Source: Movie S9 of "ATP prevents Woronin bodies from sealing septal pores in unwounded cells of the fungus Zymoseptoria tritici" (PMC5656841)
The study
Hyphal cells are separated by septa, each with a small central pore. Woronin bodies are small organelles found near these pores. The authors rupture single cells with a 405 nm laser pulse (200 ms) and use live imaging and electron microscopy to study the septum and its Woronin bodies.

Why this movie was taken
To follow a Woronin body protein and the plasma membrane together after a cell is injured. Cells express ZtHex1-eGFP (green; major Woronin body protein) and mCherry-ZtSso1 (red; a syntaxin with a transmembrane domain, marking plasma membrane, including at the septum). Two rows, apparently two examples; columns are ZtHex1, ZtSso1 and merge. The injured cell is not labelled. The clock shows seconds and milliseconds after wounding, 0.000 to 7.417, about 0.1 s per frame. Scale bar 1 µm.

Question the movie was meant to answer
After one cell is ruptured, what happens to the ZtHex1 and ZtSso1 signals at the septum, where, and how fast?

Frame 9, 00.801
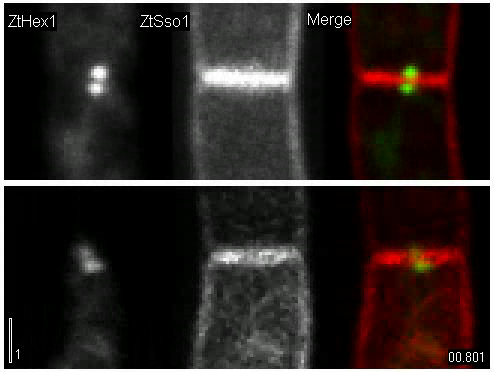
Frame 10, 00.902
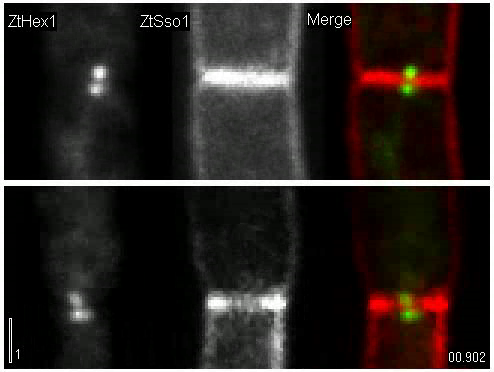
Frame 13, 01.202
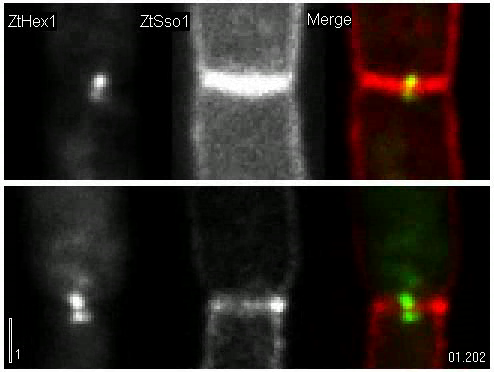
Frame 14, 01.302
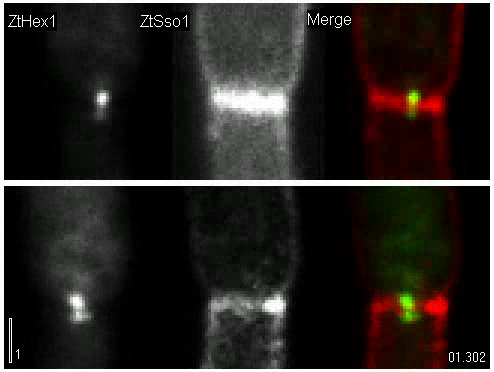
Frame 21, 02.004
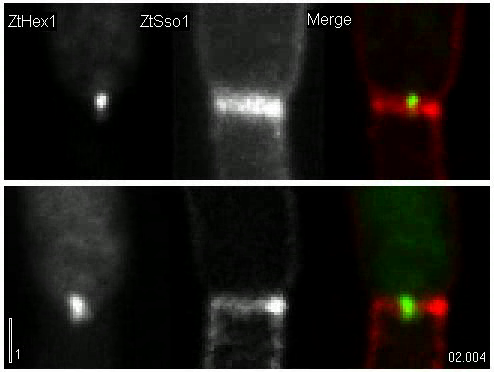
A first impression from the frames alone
The Woronin body moves into the septal plane before the burst cell's wall recoils. Frames: ZtHex1 on the intact-cell side begins to overlap ZtSso1 at about 1.0 s. By 1.2 s it has moved further than the gently bowed septum, while the cell below is still wide. The large septal shift and narrowing appear only at 1.3 s. Inference: plugging may be triggered by early flow or a small pressure difference and may precede most wall shrinkage, so the septum could be partly closed before full collapse. The order is less clear in the lower pair. Septal bowing could also bring the two signals together by tilt.

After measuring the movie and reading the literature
Pore plug moves before the burst cell shrinks
In six of eight laser-wounded fungal cells that later narrowed abruptly, the small bodies that plug the pore between cells had already shifted toward the wounded side one or more frames earlier, but the films do not show that the pore was sealed by then.

What cannot be tested comes first: no film here records flow through the pore, so whether the pore is closed before the burst cell collapses is unknown. After collapse the two ZtHex1 signals often separate again, and in S9 the body returns to its original distance from the septal centre. That speaks against reading the early overlap as a finished plug.

The observed order is nevertheless real. In the upper septum of S9 nothing moves for ten frames. In frames 11 to 13 the intact-side ZtHex1 spot travels about 160 nm toward the injured cell while the middle of the septum travels about 100 nm and bows by about 2 px. Its edge gains 1.8 to 3 px on the septum against a scatter of 0.4 px. The injured cell stays full width, then narrows abruptly in frame 14. The lower septum, which the first reader thought unclear, shows the same order over two frames.

Across S9, S6 and S7, eight septa later narrow. Movement comes first in six: both in S9, S6, and S7 cells 3, 4 and 5. S7 cell 1 is ambiguous. S7 cell 2 goes the other way by one frame: the cell narrows from 109 to 90 px before the spot moves. S7 cell 3 is the longest case, about 1.2 s beside a full-width cell. In S8, four of four septa show movement with no measured narrowing, though without a septum marker. Only three septa have that marker, and in all three the body gains on the septum before narrowing. S3, without ZtHex1, shows bow and collapse within about one frame.

Part of the overlap is geometry. The septum bows in the same frame as the body starts, so a pressure difference already exists: movement precedes visible recoil, not the pressure difference. The septal image thickens as it domes. In S7 cell 4 the two spots do not clearly approach each other. In S9 upper and S7 cell 3, however, they approach by 15 and 24% in one colour, and in S6 they merge with almost no bow. Doming alone explains this poorly (inference). I favour movement driven by an early, small pressure difference, added to bowing; that cause is inferred. Narrowing may start earlier nearer the wound, out of view.

The source paper reports plugging within about 1 s, septal bending and peak fusion (Figure 3c), but its text, Figures 1-3 and supplement never time movement against narrowing. The group's review does not either, nor did four searches find it. What remains new is a modest ordering result in a few cells, recorded at 100-150 ms exposure. Imaging at 5-10 ms with a flow marker would decide.

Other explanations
1. Septal doming or tilt alone. For: same-frame onset, thicker septal image, offset reverts after collapse, no spot closing in S7 #4. Against: spots approach each other in one colour in S9 upper and S7 #3 and merge in S6 with almost no bow. A 15% shortening needs about 30 degrees of tilt at the centre, where the bow is only 2.5 px over about 2 µm (inference). About 0.3.
2. Frame blending within a 100-150 ms exposure. May explain single transitional frames (S9 lower frame 9, S7 #1 frame 11, S7 #2 frame 9, S3 frames 20 and 25). Cannot explain 3-13 graded frames in S9 upper, S6 and S7 #3. About 0.05 for those.
3. Narrowing or pressure loss begins nearer the wound, out of view. Only the part near the septum is imaged; cannot be excluded. About 0.4 as a contribution.
4. Active, ATP- or tether-dependent movement. Proposed in the paper; these films do not test it. The early bow shows a pressure difference already exists. About 0.15.
5. Two-colour misregistration. Dual-View capture is simultaneous and the baseline is steady to 0.4 px. About 0.03.

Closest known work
Nearest: PMC5656841 (opened, the source): same films; plugging, bending and peak fusion within about 1 s. Left as new: only the order of body movement before visible narrowing, in 6 of 8 septa. PMC5745230 (opened, same group's review): 85% close from the intact side, flushing by pressure; no timing against collapse. PMC2690989 (opened, passages): Leashin tether, bodies 100-200 nm from the pore, elastic; no wound time course in passages read. PMC10023807 (opened, passages): A. oryzae plugging genes, scored 2 min after hypotonic shock; no sub-second order in passages read. PMC5345055 (abstract only): Lah and Spa10 tethering. Four searches found no timing of movement against recoil; older closed-access work (Markham & Collinge; Berns et al.) was not reachable.

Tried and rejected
Missing tests that cannot be run here: flow through the pore or a sealing marker, faster imaging, a view of the wound site. Rejected measurements: two-Gaussian fits after the lower spot dims (S9 upper from frame 17); S6 spot distance after merging, replaced by pair length; first S7 #5 tracking, redone; S7 gradient widths, replaced by half-maximum; S7 #2 width from frame 20-21; first S9 lower septal-edge and some wall-peak widths, redone in a check. S8 widths come from ZtHex1 glow and are insensitive. Earlier statement that no septum showed the reverse order is withdrawn: S7 #2 does by one frame. Green brightening before movement in S7 #3 and #4 may mark the laser, but per-frame display scaling prevents a claim. Hazy S3 frames may be laser flash or rescaled blur.

